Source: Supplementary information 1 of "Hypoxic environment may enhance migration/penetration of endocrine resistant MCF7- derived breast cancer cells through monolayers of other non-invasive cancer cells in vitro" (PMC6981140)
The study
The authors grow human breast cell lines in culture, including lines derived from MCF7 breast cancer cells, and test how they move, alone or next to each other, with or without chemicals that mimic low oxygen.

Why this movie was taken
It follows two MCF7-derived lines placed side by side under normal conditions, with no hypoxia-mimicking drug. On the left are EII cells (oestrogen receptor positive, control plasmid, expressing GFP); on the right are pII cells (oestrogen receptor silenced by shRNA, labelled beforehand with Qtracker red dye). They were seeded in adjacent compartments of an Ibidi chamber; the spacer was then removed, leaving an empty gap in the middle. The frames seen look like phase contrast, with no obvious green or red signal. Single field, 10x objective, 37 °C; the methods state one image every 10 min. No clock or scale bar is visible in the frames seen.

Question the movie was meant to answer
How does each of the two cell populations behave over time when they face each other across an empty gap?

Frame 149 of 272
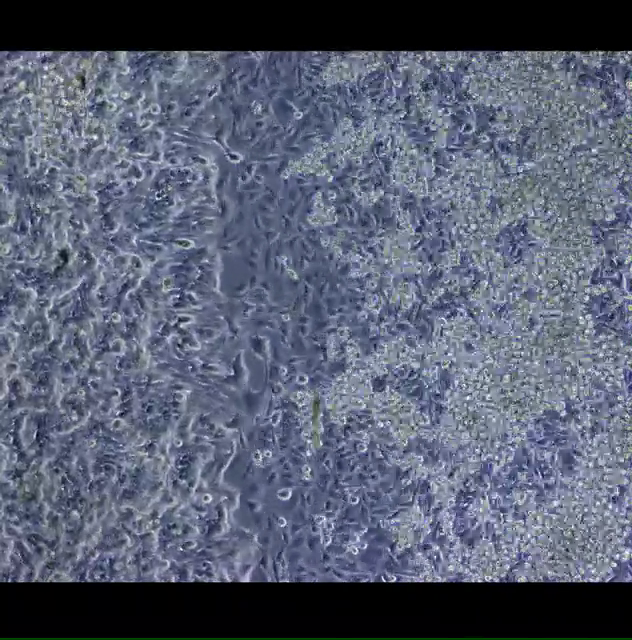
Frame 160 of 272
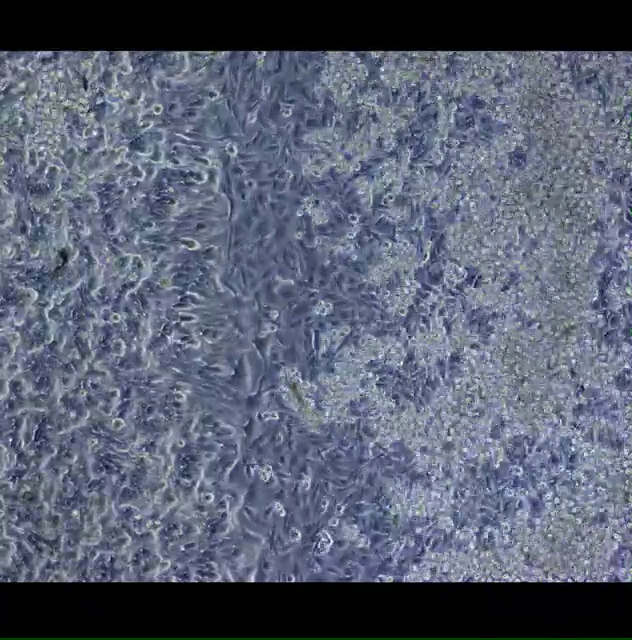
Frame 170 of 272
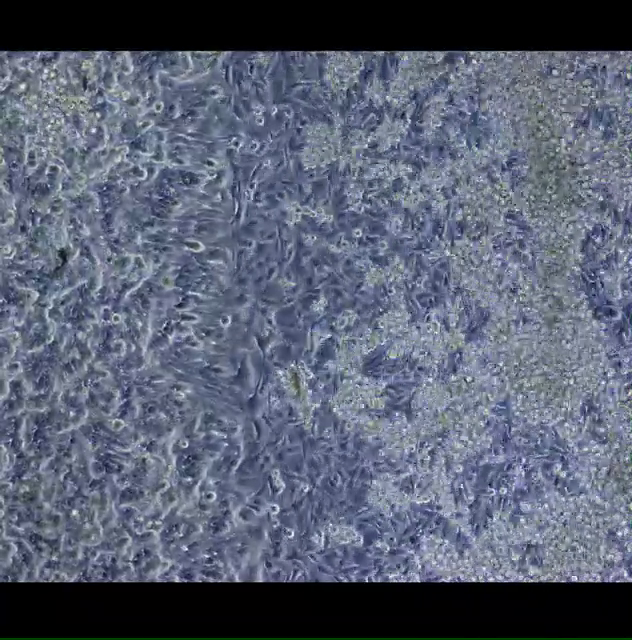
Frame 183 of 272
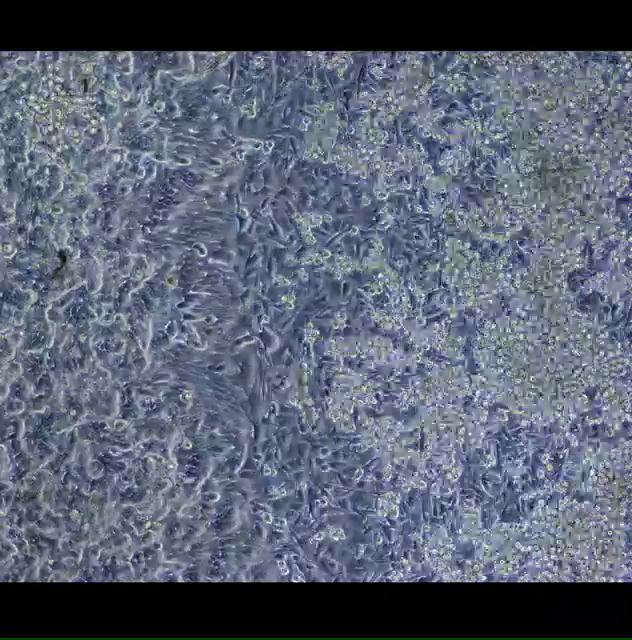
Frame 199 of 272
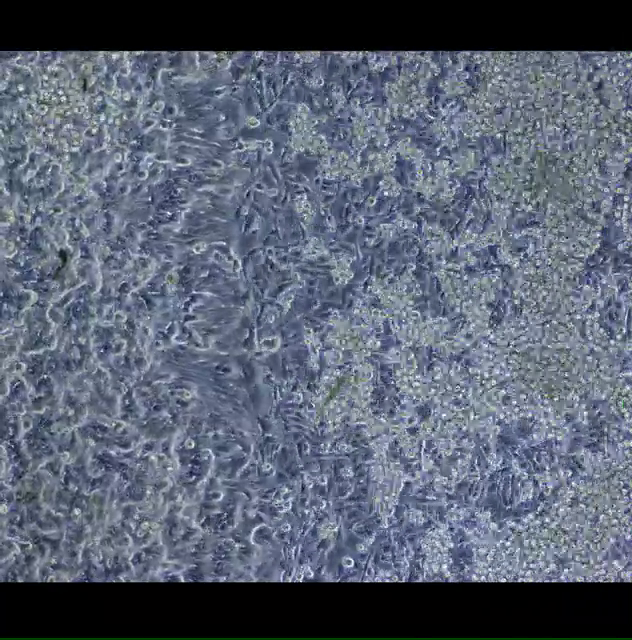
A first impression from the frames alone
The EII sheet divides into a stretched front band and a nearly stationary, ridged interior. Seen: the initially flat EII sheet gains bright, winding ridges in its interior from roughly frame 31 onward. From about frame 139, cells behind the margin are drawn out toward the pII side and stay so to the end, leaving a smoother band next to a ridged interior. Small dark marks inside the sheet hardly move while the margin advances by about a quarter of the gap. Inference: the edge stretches a limited zone and interior cells do not flow in to relieve it, so the sheet behaves partly as an elastic solid. The ridges could be tall or rounded cells, multilayering, or local buckling. The background does not predict this split or how long it lasts.

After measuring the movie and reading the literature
Only the edge of the cell sheet stretches
In one movie, as a breast cancer cell sheet slowly entered an empty gap, only its outermost strip stretched, about two to three times, while cells further back hardly moved for about 45 hours.

What cannot be decided comes first. There is one movie of one sheet, with no replicate, no EII-only control, no fluorescence, and no cutting, force or junction data. The cause of what follows is therefore inferred.

What is seen is clear. In 21 of 21 rows, displacement toward the gap fell in order from the front strip to the middle to the interior; the front moved 32-82 px, and the interior stayed within 5 px of its starting place in 18 of 21 rows. Averaged over about 300 tracked points, material at the edge moved 69 px, material 25-40 px behind it 30 px, and material more than 80 px behind under 2 px. The outermost material stretched almost threefold. A synthetic deformation and back-tracking show that the method does not create this. No row retracted by more than 3 px after frame 210.

The first reading needs two corrections. Stretch builds from the start, not from frame 139; only the visible drawn-out texture appears at about frames 140-150. The ridges rise modestly by frames 31-61 over the whole sheet, front included, so they are not a product of the split.

How does the strain zone change with time? My first analysis suggested a fixed depth. Testing it row by row weakened that: the depth grew in 15 of 21 rows, and jointly as time to the power 0.11 (interval 0.03-0.19). This is far slower than simple diffusion, yet a diffusive model fits almost as well overall (rms 6.14 against 6.01 px). An anchored elastic sheet pulled by its front rows remains my preferred account at about even odds; a motility gradient in the front rows or drag-limited spreading are live alternatives. Divisions were not counted. The band is not mainly pII, because its tracks begin inside EII before contact.

The paper says the EII cells did not move. Fig. 7C, enlarged, is the only figure of this movie and measures nothing on the EII side; Figs 8 and 9 add no profile. In the pixels the interior fits that statement, but the margin had crossed about 15% of the gap by frame 121.

Fast edges and slow interiors are known for MCF7 itself (PMC4831833), and finite force-transmission lengths for MDCK and HaCaT (PMC6110746). What is left is a measured strain profile lasting about 45 h in an EII sheet and a correction to the paper's description: a new case of a known kind.

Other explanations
1. Front rows more motile or flatter on their own account, without long-range elastic pull (about 25%). For: gives a fixed zone. Against: the linear-ramp version fits worst (rms 6.36), but a smooth motility gradient would fit equally. Not separable here.
2. Elastic or viscous sheet limited by drag, strain diffusing inward (about 15%). For: fits almost as well, rms 6.14 versus 6.01. Against: cost is higher (20819 versus 19675) and free exponent is 0.11 (CI 0.03-0.19), below the 0.5 of simple diffusive scaling. I had called this unsupported; it is only disfavoured.
3. Growth by division in the front (about 7%). Divisions not counted. Against: front texture elongates along x.
4. Band made of pII cells (under 3%). Against: tracks into it start inside EII at frame 9. Some intermixed pII cannot be excluded without fluorescence; the paper counts about 10 in the EII layer by day 3.
5. Tracking or codec artefact (under 1%). Against: synthetic control, back-tracking, kymographs.
Ridges as a product of the split: not supported; they appear early and sheet-wide. Their nature (height, multilayer, buckling) is untested.

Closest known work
Nearest: PMC4831833 (opened), MCF7 and MDCK released from stencils; in both, edges move fastest and interiors slowest over 48 h. Same: parental line and edge-fast pattern. Left as new here: a cumulative strain profile with distance, its slow deepening over about 45 h, and its persistence against a facing pII population.
PMC6110746 (opened): MDCK/HaCaT, elastic localisation length about 168 um. Same: finite force-transmission length. Differs: cell type, leader fingers, longer length.
PMC7591531 (opened): MDCKII front cells elongate and move, bulk stays jammed. Differs: front advances about 500 um in 4 h.
PMC5990758 (opened): non-dividing MDCK, migration over millimetres; contrast case.
PMC6589087 (abstract only): heterotypic repulsion; not a test of this.

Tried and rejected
My earlier claim that the decay length is constant or frozen: withdrawn. It lengthens in 15 of 21 rows and by t^0.11 in the joint fit.
My earlier claim that diffusive spreading is rejected: narrowed to weakly disfavoured.
Stage drift: interior offset about 1 px or less over frames 31-121 and 121-272, about 2 px near the start; tracking began at frame 9.
Stretch starting at frame 139: rejected. Ridges confined to the interior at onset: not supported.
Threshold margin detection fails near contact (7 of 22 valid bands at frame 139); later edge values rest on tracks and kymographs.
pII rod marker moved left about 100 px and partly back (by eye); not pursued.
Searches in checks returned mostly irrelevant papers.

